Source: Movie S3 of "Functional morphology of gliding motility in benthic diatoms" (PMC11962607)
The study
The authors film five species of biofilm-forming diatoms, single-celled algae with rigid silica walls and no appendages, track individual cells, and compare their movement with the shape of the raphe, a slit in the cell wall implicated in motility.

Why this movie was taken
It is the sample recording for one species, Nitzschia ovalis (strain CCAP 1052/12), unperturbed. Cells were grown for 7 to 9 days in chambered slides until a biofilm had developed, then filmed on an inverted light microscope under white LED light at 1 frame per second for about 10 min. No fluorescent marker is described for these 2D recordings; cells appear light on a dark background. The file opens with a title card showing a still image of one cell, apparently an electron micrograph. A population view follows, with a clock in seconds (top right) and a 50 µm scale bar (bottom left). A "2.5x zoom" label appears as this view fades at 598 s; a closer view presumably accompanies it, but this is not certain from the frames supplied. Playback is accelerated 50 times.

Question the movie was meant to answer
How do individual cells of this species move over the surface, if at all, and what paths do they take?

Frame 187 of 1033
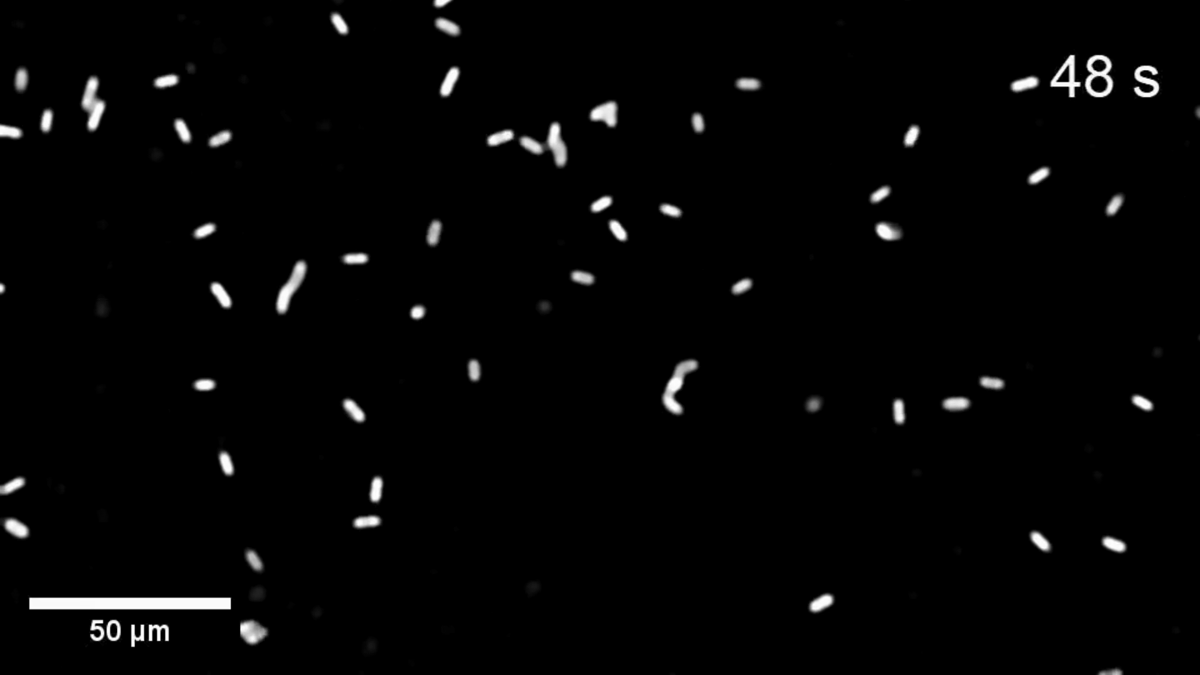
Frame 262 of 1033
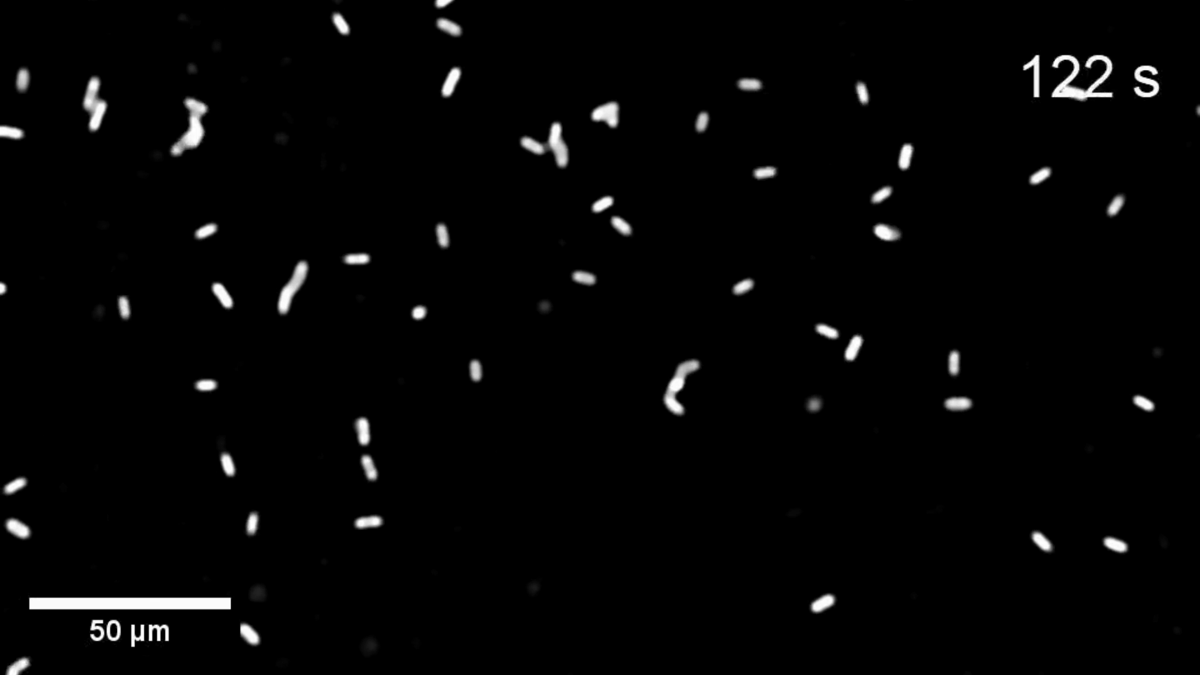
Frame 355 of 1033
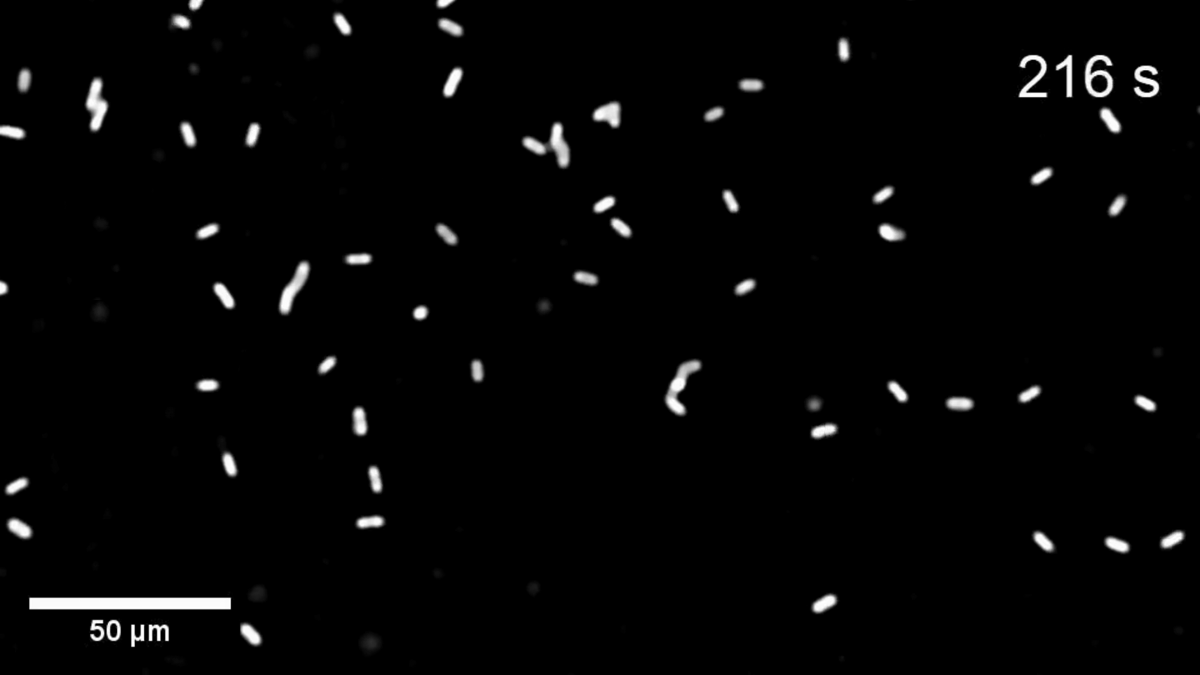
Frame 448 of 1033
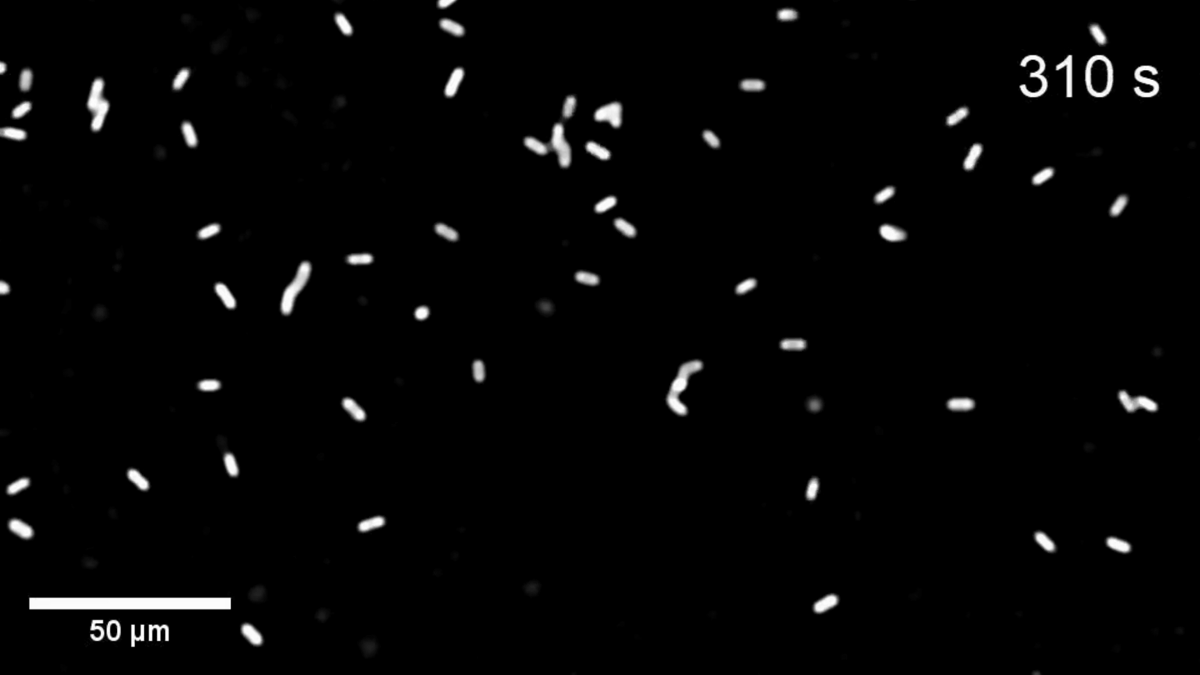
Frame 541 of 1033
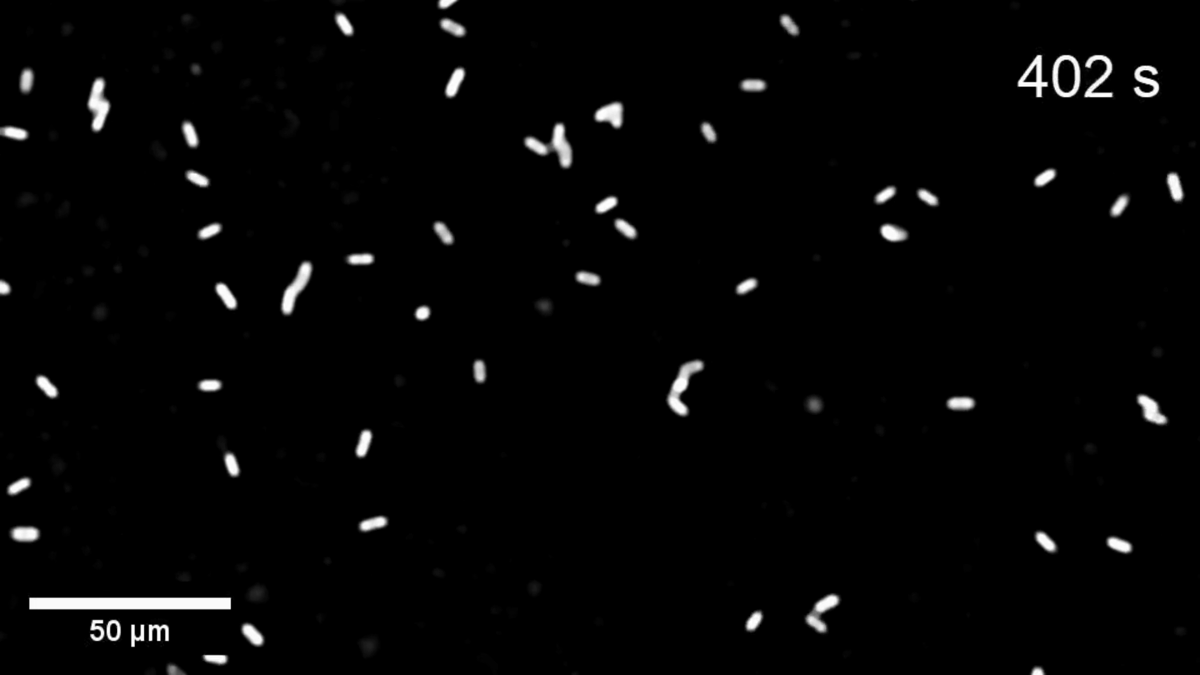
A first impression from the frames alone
A cell shuttles between the same two end positions about one body length apart, as if on a short tether. Seen: the notes treat this cell's moves as separate events, but across the sheets they form a bounded oscillation. It sits tilted at an upper position until about 72 s, lies lower and more upright by 94 s, and is back by 262 s. It waits until about 346 s, reaches the lower position by about 402-408 s, returns by about 470-494 s, waits until about 534 s, and is at the lower position again by about 570-588 s. Each excursion turns the axis the same way and each return undoes the turn. The full span is roughly 8-10 µm, close to one cell length. Inference: if the cell holds one persistent adhesion to the surface and its raphe slides over that point, travel would be limited to about the raphe length and motor reversal would occur at the ends. That differs from ordinary shuttling, which has no fixed end stations. Alternatives are neighbours acting as stops, or chance reversals. Identity is least certain around 156-200 s, when cells touch here.

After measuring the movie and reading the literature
A slow diatom shuttles along one short arc
In one film, one slow Nitzschia cell slid back and forth along roughly the same short curved path, about one cell length long, which looks like ordinary gliding and reversing; a test for a fixed attachment point came out against a rigid one.

This is one cell in one film. It sits tilted, slides down a short curve while swinging upright, stops, and slides back to its old tilt. A fitted track shows three visits to each end and five legs, the last cut by the end of the clip. The cell is the same throughout: close-ups during its contact with a neighbour show two bodies, and the neighbour is the one that leaves. Drift is small and mostly at right angles to the motion. The observation is real.

The tether reading did worse. It needs one surface point that stays under the cell, and travel no longer than the raphe. The best point lay beyond the cell's end in a third of frames, and the longest leg, 9.6 µm, exceeded the 7.2-8.0 µm cell. The end points also scatter by 1.6-2.5 µm, and the shallowest lower visit happened while a neighbour was touching. A strand that stretches 1-2 µm is not excluded. Labelling mucilage, or comparing span with length in many Nitzschia cells, could not be done.

The striking turn and return needs no tether. Motion is almost all along the cell's long axis, and tilt follows distance along an arc of about 9 µm radius, a curvature typical of this species and its raphe in the paper. A cell that reverses on such an arc must undo its turn. Craspedostauros is described the same way, as a car backing up with a fixed steering wheel, and the source paper reports Nitzschia reversals with continuous tilt and stops averaging 35 s. Why this cell reverses where it does is untested.

Some measurements go against a purely random reverser. Four legs this even have P of about 0.01 if leg lengths are exponential, though the cell was chosen for looking regular and automatic tracking gave less even legs (CV 0.27). Lower-end tilt varied by 10°, and radii of other cells here vary widely, so the arc is approximate.

Shuttling over about one body length also appears in 2 other tracks of 40 here, 24 of 94 in Cylindrotheca, 32 of 56 in Pleurosigma, 1 of 61 in Halamphora and 0 of 55 in Seminavis, with a filter that favours such spans. The paper calls Pleurosigma the only oscillating species but analysed only cells that moved at least 15 body lengths. This one moved about five, so it was probably left out; that is an inference.

Conclusion: most likely an ordinary glide-and-reverse on a raphe-shaped arc.

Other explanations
1. One persistent anchor with the raphe sliding over it from pole to pole (about 10%).
FOR: span about one cell length; the lower pole at the upper extreme lies near the upper pole at the lower extreme; legs are fairly even.
AGAINST: the test it needs came out against a rigid anchor. The best fixed lab point lies 4.8-5.0 µm from the centre along the axis at the extremes (half-length 3.7 µm), within the half-length in only 67% of frames, and up to 1.2-1.4 µm off axis. The longest leg (9.6 µm) exceeds cell length (7.2-8.0 µm). End points scatter by 1.6-2.5 µm. An elastic strand of 1-2 µm would rescue it, but then any one-length shuttle fits. Mucilage labelling, and span against length in many cells, cannot be tested here.

2. Neighbours as stops (about 5% as the full cause).
FOR: the first lower visit was shallow while a neighbour touched the lower pole, and the cell started back as the neighbour left.
AGAINST: no contact in the sampled frames at the second lower turn or the upper turns.

3. Re-use of a mucilage trail or sticky patch (about 5% as the main cause; may add to the leading explanation). No trail is visible and nothing labels one; untested.

4. Identity swap, drift or tracking artefact (under 1%): continuous path; the 7 px drift is in x, the motion about 35 px in y.

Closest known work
PMC13056149 (nearest; passages opened; Craspedostauros, 2026). SAME: path curvature comes from raphe geometry and is mostly kept on reversal, "similar to a car going back and forward with a fixed steering wheel"; stalling and tug-of-war discussed. DIFFERS: reversals about once per mm, no cell-length shuttle.

PMC11962607 (source, opened). SAME: curved glide plus reverse in this species; constrained quasi-periodic tracks in Pleurosigma. DIFFERS: no slow Nitzschia shuttle described.

PMC11420354 (passages opened). SAME: myosin reversal accompanies cell reversal; opposed myosin movement in some cells. DIFFERS: no bounded shuttle in the passages read.

PMC13104615 (review, passages opened). Mucilage strands as tethers that motors pull on; no single-tether oscillation in the passages read.

PMC3679542 (abstract only, not opened). Chlamydomonas surface gliding; different machinery.

LEFT AS NEW: one measured example of a slow Nitzschia cell going over the same roughly one-length arc five times in 10 min.

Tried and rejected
Nearest-neighbour blob tracking lost the cell during contacts and started from a wrong seed; replaced by capsule fitting. Without drift correction the end points shift by up to 1.7 µm in x. The fixed-point test went against a rigid tether but cannot exclude an elastic one. Span against length across shuttlers was rejected as evidence because the filter preselects spans near one length. Shared curvature across the film's cells was not shown: fitted radii spread over 1.3-94 µm. Full-rate data were not available, as every second frame is decoded. The zoomed part of the movie shows a circling cell, not this one.

